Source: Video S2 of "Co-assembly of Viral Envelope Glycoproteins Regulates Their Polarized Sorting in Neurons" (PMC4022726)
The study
The authors express the Nipah virus fusion (NiV-F) and attachment (NiV-G) glycoproteins, singly or together, in cultured embryonic rat hippocampal neurons and ask how each is distributed between the somatodendritic and axonal domains.

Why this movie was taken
It is the dendrite part of the live imaging; a companion movie covers axons. Neurons were transfected on day in vitro 5 and imaged on day 10 by spinning-disk microscopy (63x, single focal level). Three blocks, each with two grayscale strips and a colour merge of a straightened dendrite: top, NiV-F-GFP (green) with mCherry-tubulin (red, fills dendrites and axons); middle, NiV-G-mCherry (red) with GFP (green, fills the cell); bottom, NiV-F-GFP (green) with NiV-G-mCherry (red), where yellow means overlap. Soma is to the left; left-to-right is anterograde, right-to-left retrograde. Images every 500 ms for 60 s according to the methods; playback labelled 5x real time; no clock. Scale bar 10 µm.

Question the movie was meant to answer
How are NiV-F and NiV-G distributed in dendrites, do they move and in which directions, and how far do their signals coincide when both are expressed?

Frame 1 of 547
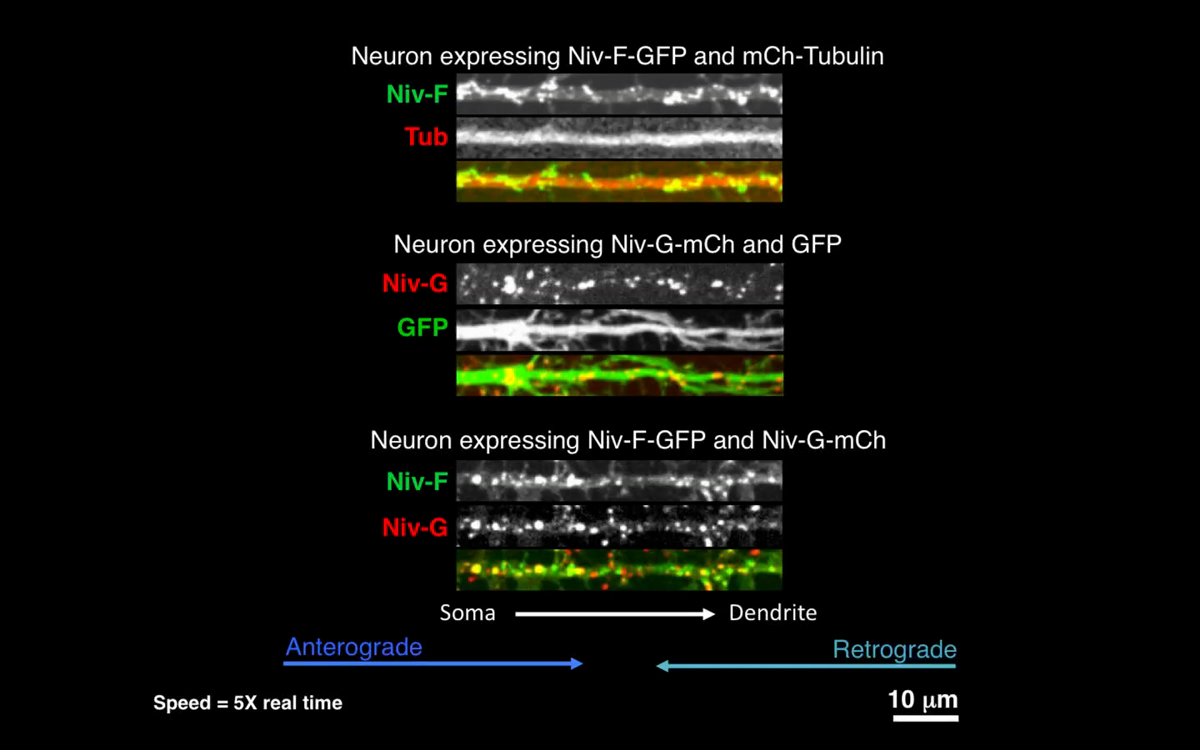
Each strip follows a dendrite of a living hippocampal neuron, a cable of microtubules that carries membrane proteins made mainly in the soma. Dendritic microtubules are known to have mixed polarity, so kinesins and dynein can move vesicles both outward and back. In other cells, NiV-G binds ephrin-B2/B3 and triggers NiV-F to fuse membranes; F first reaches the surface, is endocytosed, cut by cathepsins and recycled. Puncta could therefore be secretory carriers, endosomes or lysosomes, which these tags cannot separate. The experiment asks whether each protein enters dendrites, moves there, and shares carriers with its partner.

Both glycoproteins already occupy the dendrites. Expressed alone, NiV-F forms dense, irregular clusters along and beside the tubulin-filled shaft, while NiV-G sits in more separate puncta along a GFP-filled, branching dendrite, so neither needs the other to get in. When they are co-expressed, many puncta carry both, including several of the largest near the soma, but others are mostly F or mostly G. F also faintly outlines the shaft and fine side processes, probably as a surface pool. Some G-only spots lie off the shaft, perhaps in thin processes or outside this cell. Shared position suggests common compartments; only joint movement would show shared transport.

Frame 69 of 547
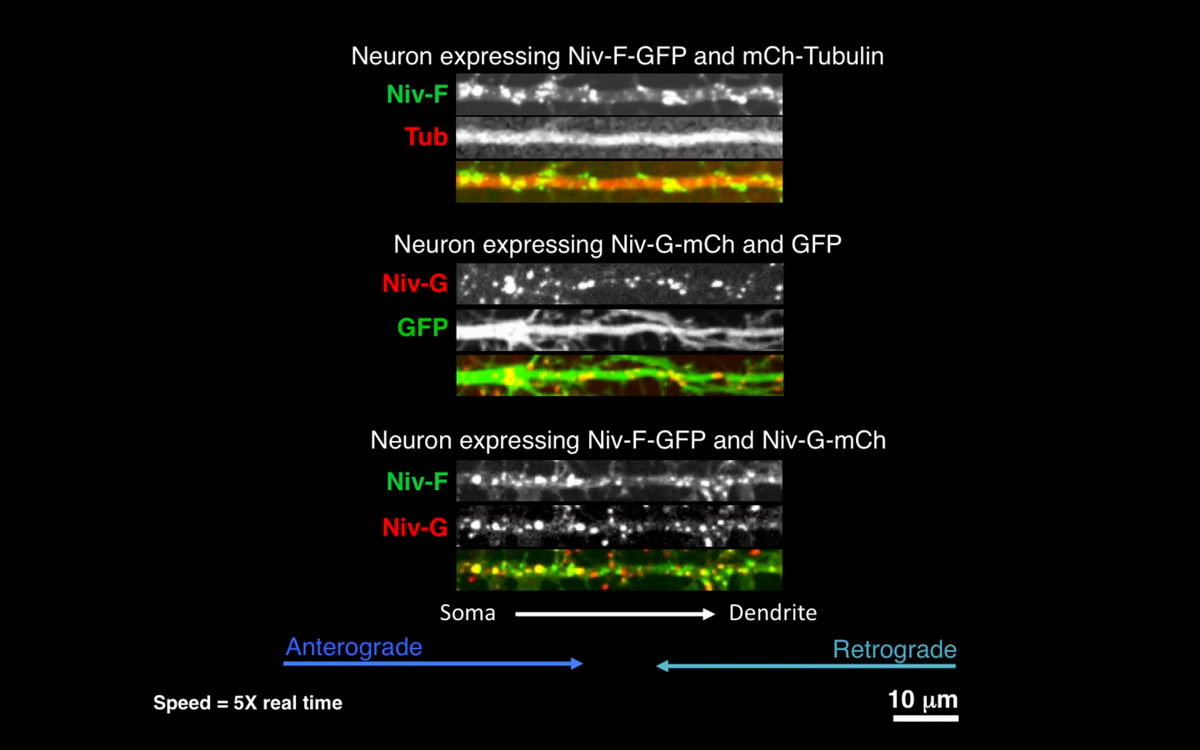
NiV-F expressed alone is moving along the dendrite, and at least one carrier can be followed toward the soma. A punctum beside a bright, stationary cluster far out travels about 5 µm inward in roughly 8 s (near 0.6 µm/s) and stops just short of the large cluster in the distal half, which holds its place. The tubulin-filled shaft does not shift, so the cargo is moving rather than the dendrite. Dynein, or a kinesin on a microtubule pointing toward the soma, would give this speed; the cargo is probably an endosome or secretory carrier.

Near the soma, a nearly continuous run of F breaks into separate rounder clusters with gaps between them, and clusters farther out change shape. There F is too crowded to follow single vesicles, and some apparent mergers may be vesicles passing each other. Mobile carriers thus run between compartments that stay put.

The NiV-G and co-expression dendrites are held stills here, so they cannot show whether G moves or whether F travels with it. Their overlap is a snapshot.

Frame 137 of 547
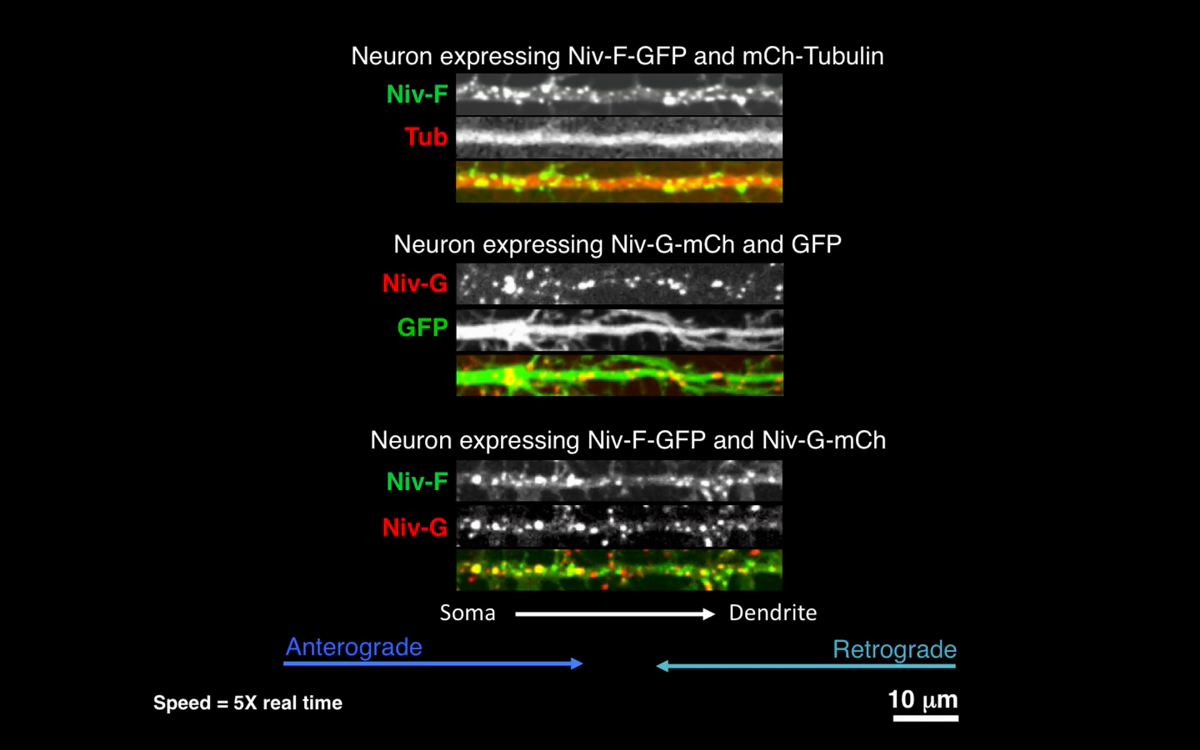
NiV-F expressed alone now moves in both directions, with carriers threading between compartments that stay put. Another punctum runs inward along the same distal stretch as before, about 5 µm in 6 to 7 s (near 0.8 µm/s), so this stretch is a repeated route. In the proximal half, a bright punctum begins to creep outward at only about 0.1 to 0.2 µm/s, as though its motors pull against tethers or against each other. Vertebrate dendrites mix plus-end-out and minus-end-out microtubules [PMC12718633], so dynein or a kinesin could account for either direction.

The bright mid-shaft cluster gives way to smaller puncta, and F spots now occupy the sparse stretch just beyond the large distal cluster, which has itself become less bright and compact. That cluster's position, and the F beside the shaft near a side process, persist while the tubulin-filled shaft holds still. This fits small carriers leaving and joining longer-lived stations, probably endosomes paused or tethered to the cytoskeleton, though focus could contribute to some brightness changes. The other two dendrites are still not playing.

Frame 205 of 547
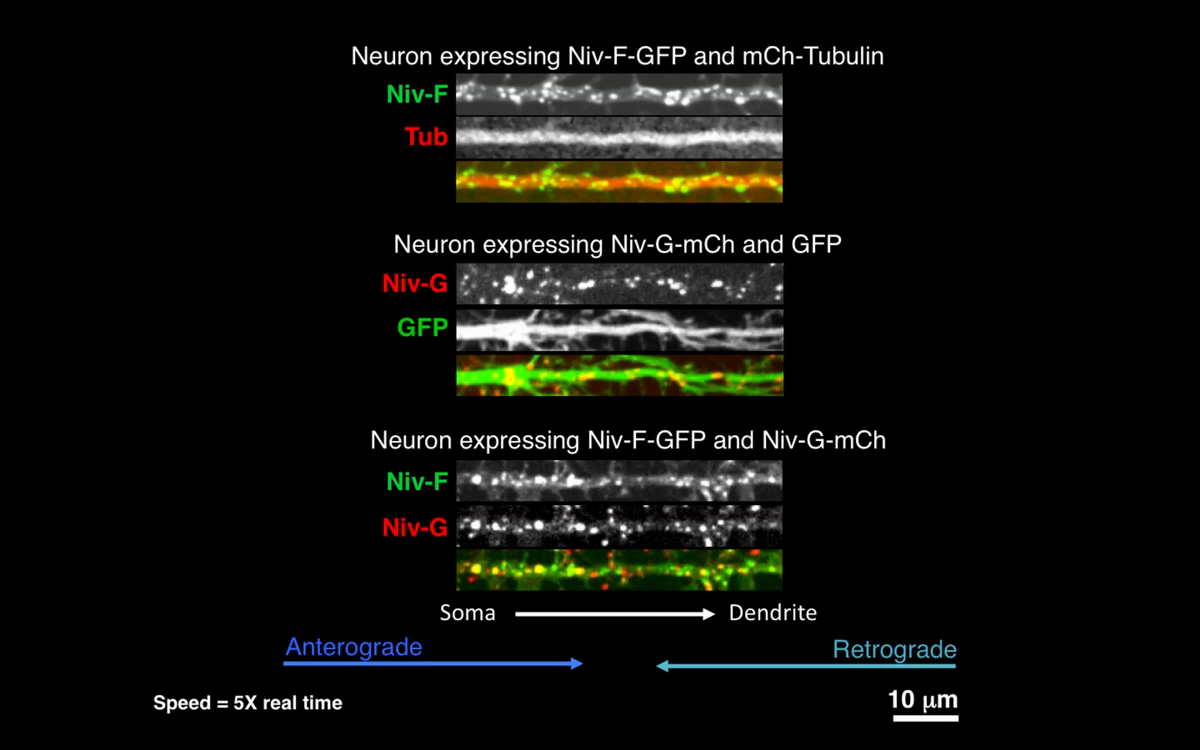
NiV-F carriers keep running both ways, and the large distal cluster behaves as a station that loosens and gathers again. The proximal punctum that was creeping outward covers the last micrometre or so and joins the stationary cluster ahead of it, completing an outward move of nearly 3 µm at about 0.2 µm/s. Another spot in the middle of the dendrite also drifts outward. Motors working against tethers, or against each other, would explain such slow progress.

The distal cluster first spreads into a chain of separate puncta reaching several micrometres farther out. By the end F is bright there again, mainly as two bodies about 2.5 µm apart at the old position, with the chain beyond them thinner. This supports reversible gathering but not fusion, since crowded vesicles can overlap and focus can shift. In the last second or so, F also brightens as a streak on the soma side of this cluster, beside a side process; that is too brief to call accumulation.

The tubulin-filled shaft holds its shape throughout. The NiV-G and co-expression dendrites are still not playing, so they say nothing yet about G movement or joint transport.

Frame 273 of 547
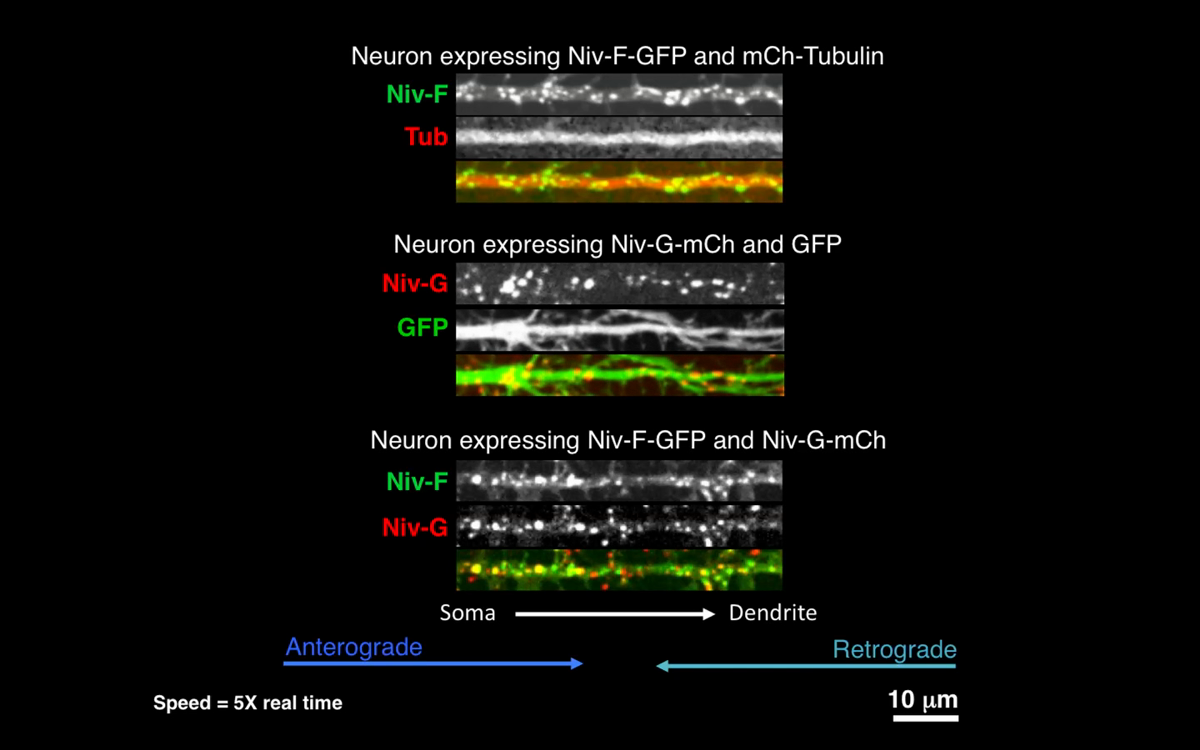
NiV-G expressed alone is mobile too, and its carriers can be followed in both directions while the GFP-filled shaft and branches keep their shape, so G can travel here without F. A bright group of G first runs toward the soma into mid-dendrite. Part of it continues inward to the bright spot beyond the proximal swelling, while another part sets off outward, covering about 11 µm in roughly 7 s (about 1.5 µm/s) until it meets a stationary compartment farther out. A third carrier comes in steadily from the distal end, about 7 µm at some 0.4 µm/s. This traffic explains why the middle empties while the distal part goes from one prominent spot to several.

The large G cluster in the swelling near the soma, where side processes leave, holds its place although smaller puncta around it change. G therefore combines long-lived stations with motor-driven runs both ways, as expected for dynein and kinesins on mixed-polarity microtubules; different speeds suggest different motors or loads.

The F-alone and co-expression blocks are now still, so the blocks play in turn: F has not biologically stopped, and joint transport remains untested.

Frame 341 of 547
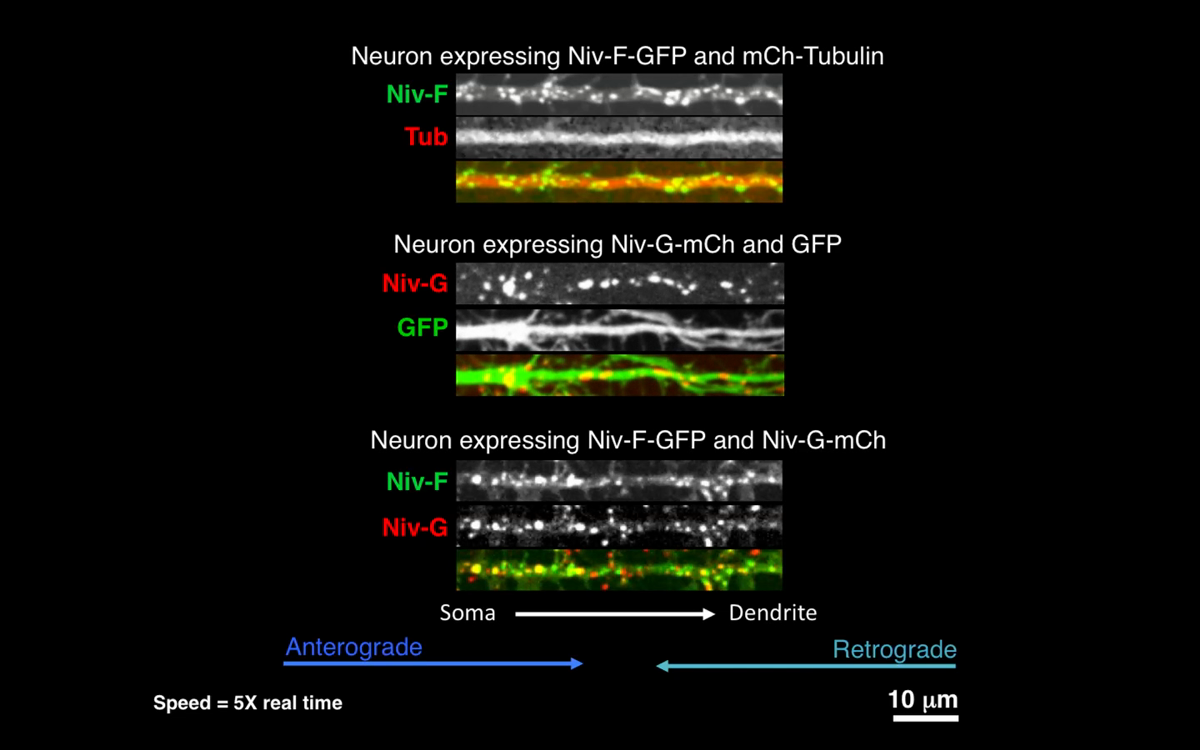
NiV-G carriers now run past each other in opposite directions, showing two-way traffic in one stretch of dendrite. A bright punctum leaves the inner side of the G body beyond the proximal swelling and moves inward about 8 µm at roughly 0.7 µm/s. Another leaves the swelling and runs outward to that body at about 2 µm/s, crossing the first on the way; a third repeats the outward run later. The crossing vesicles overlap briefly and continue, so overlap here is passing rather than fusion. Kinesin and dynein on mixed-polarity microtubules would allow this.

Farther out, a bright G group at the inner edge of the distal cluster begins moving inward, about 3 µm by now, while another carrier inches inward from more distal shaft at about 0.2 µm/s. Both help fill the sparse middle as the distal part loses puncta. Close to the soma a small punctum creeps outward at a similar slow speed. Movement is thus bidirectional, with no single net direction.

The large G cluster in the swelling persists as smaller spots around it change, and the GFP-filled shaft and branches stay in place, supporting a stable pool with mobile carriers. The other two blocks remain still, leaving joint transport untested.

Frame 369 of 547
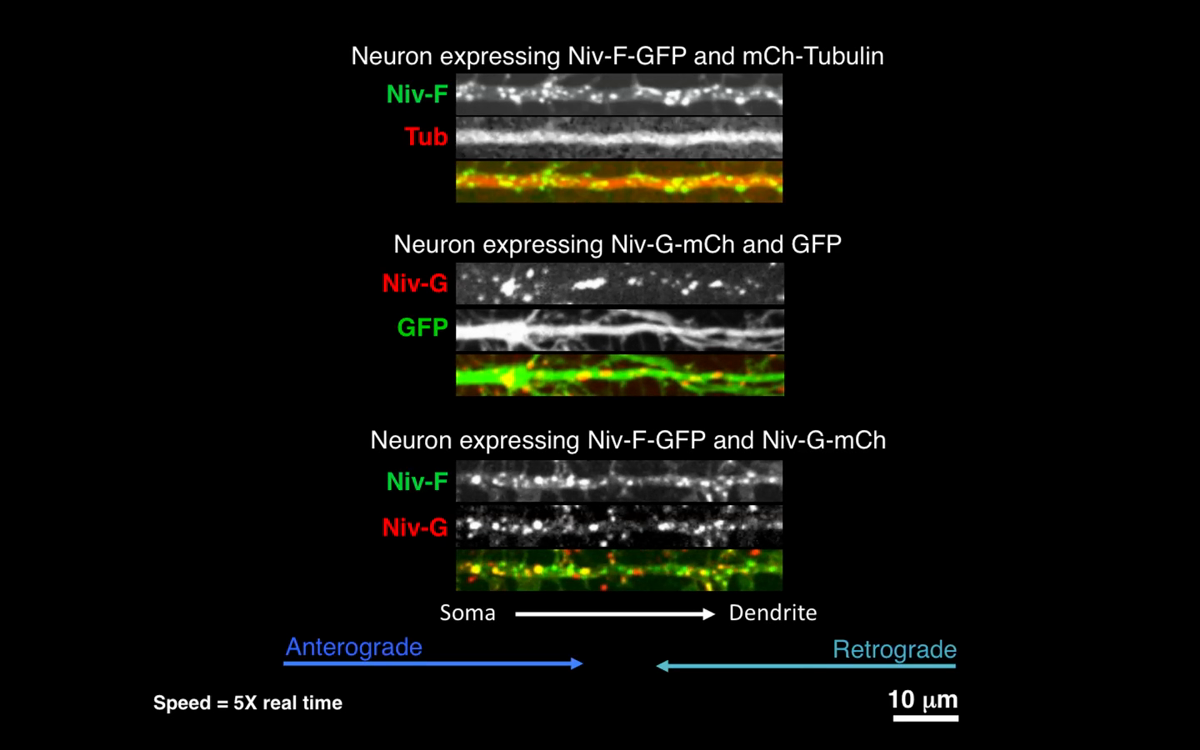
NiV-G completes its longest inward run of this stretch. The bright group that had begun to leave the distal part moves steadily on through mid-dendrite toward the soma, covering roughly 8 µm until it meets the G puncta beyond the proximal swelling, where they form one elongated group. The cluster in the swelling and the GFP-filled shaft stay put, so this is cargo transport rather than dendrite drift. If each block spans about 60 s, the speed is near 1 µm/s, fast enough for a microtubule motor. Dynein is a good candidate, although mixed-polarity microtubules would also let a kinesin carry cargo inward. The run adds to the earlier inward and outward movements of G without F, but the elongated group may be crowding rather than fusion.

The co-expressing dendrite has only just begun to play. Several large puncta carrying both proteins hold their places, while at the broad F clump near its proximal third a double-labelled punctum starts to move outward. F and G compartments can evidently rearrange together here, but this is too brief to show how far a shared carrier goes.

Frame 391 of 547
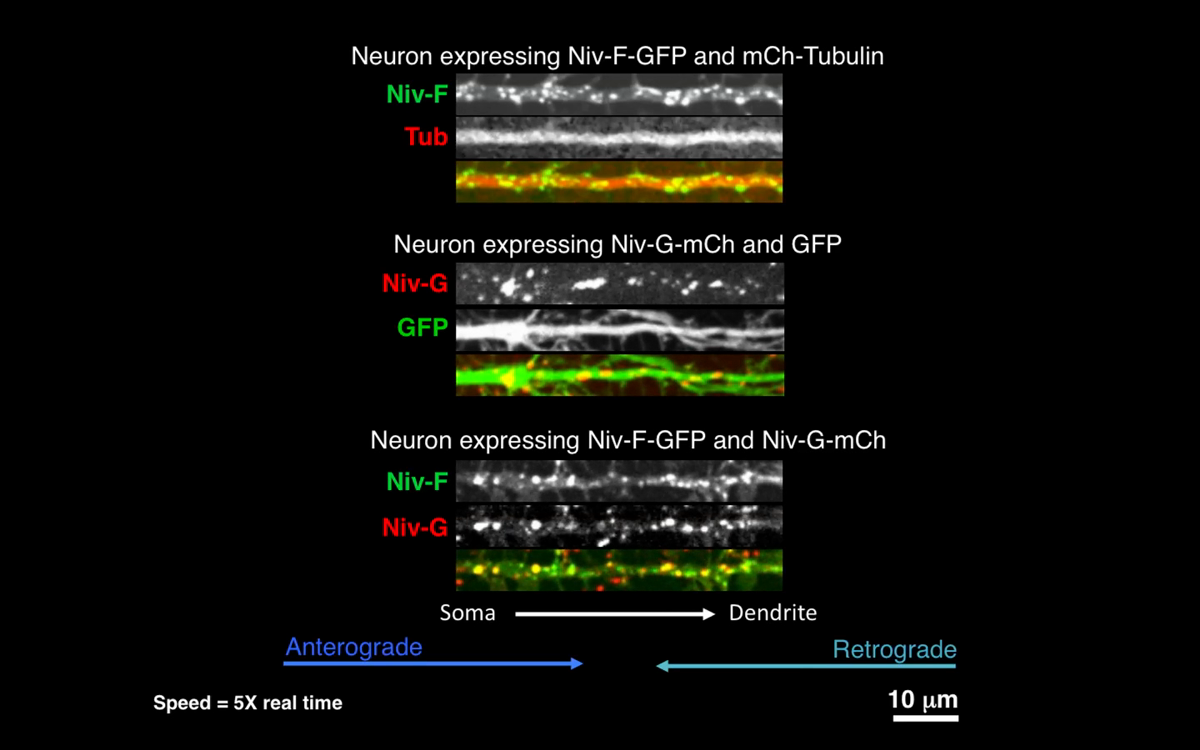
F and G now travel outward together, the first direct sign that they share carriers and not only the same stretch of dendrite. A double-labelled punctum leaves the proximal F clump and moves about 3 µm outward in 2 s. A carrier with both proteins then crosses the sparse central shaft, roughly 8 µm at about 3 µm/s, and joins the mid-to-distal puncta; the two runs may be one carrier, but it cannot be followed across the gap between them. Such speed fits a kinesin, or dynein on a minus-end-out microtubule. G sits slightly ahead of F during the fast part, as expected if the two proteins are imaged in succession.

Neighbouring puncta carrying both proteins draw into a compact, bright group where this carrier arrives, and the group then largely holds its place while the central shaft becomes sparser. Motor-driven endosomes or secretory carriers pausing at a common station would explain this.

Several large double-labelled puncta near the soma barely move, so long-lived shared pools coexist with moving carriers, as for each protein alone. Sharing remains partial: F-rich puncta persist along the shaft, and G-only spots lie beside it.

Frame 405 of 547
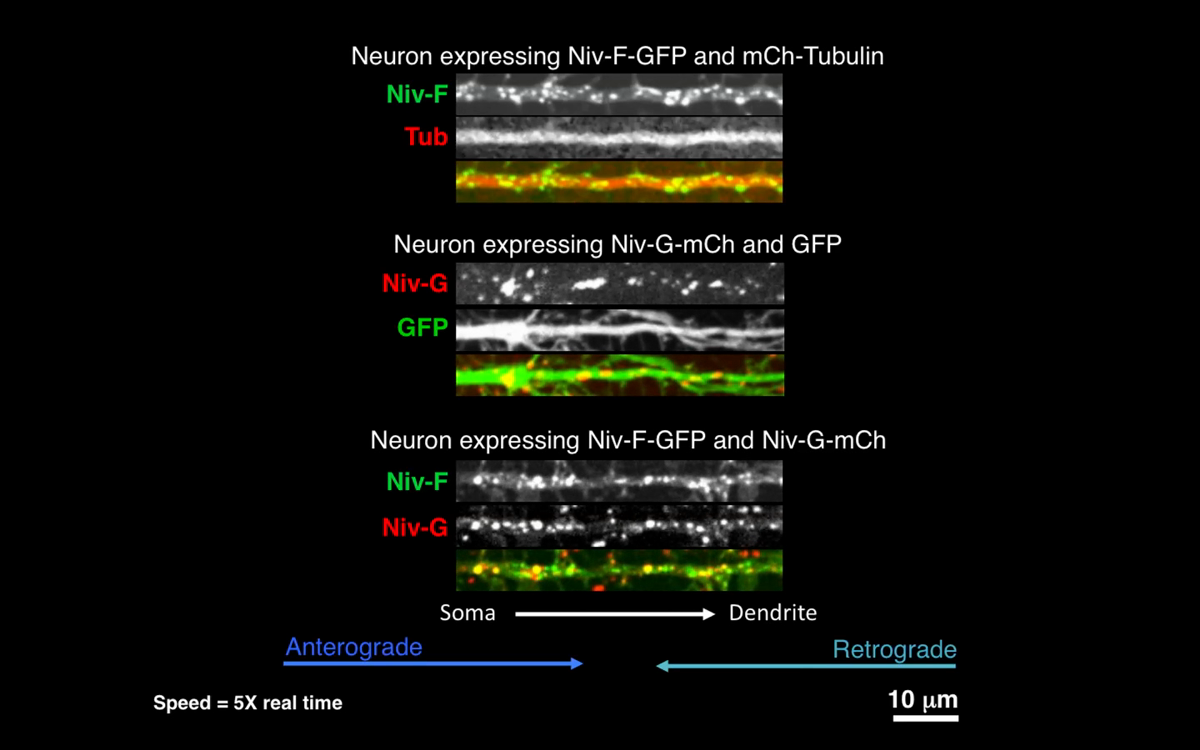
F and G now probably move together: a bright compartment carrying both proteins, from the mid-to-distal group, steps about 3 µm toward the soma and then pauses. Its F and G signals shift in the same direction at the same time, while large double-labelled puncta near the soma stay put, so the dendrite is not sliding. If this block spans 60 s, the step takes a few seconds, at several tenths of a micrometre per second or faster. This fits motor transport of a shared endosome or secretory carrier, with dynein or a kinesin on an oppositely oriented microtubule pulling it inward. In this crowded group, one vesicle could still be mistaken for its neighbour.

Nearer the soma, smaller G puncta, some with F, appear between the stationary ones, and F gathers around one of them. Mobile carriers thus intermingle with long-lived shared compartments. The group I described as largely holding its place was only pausing.

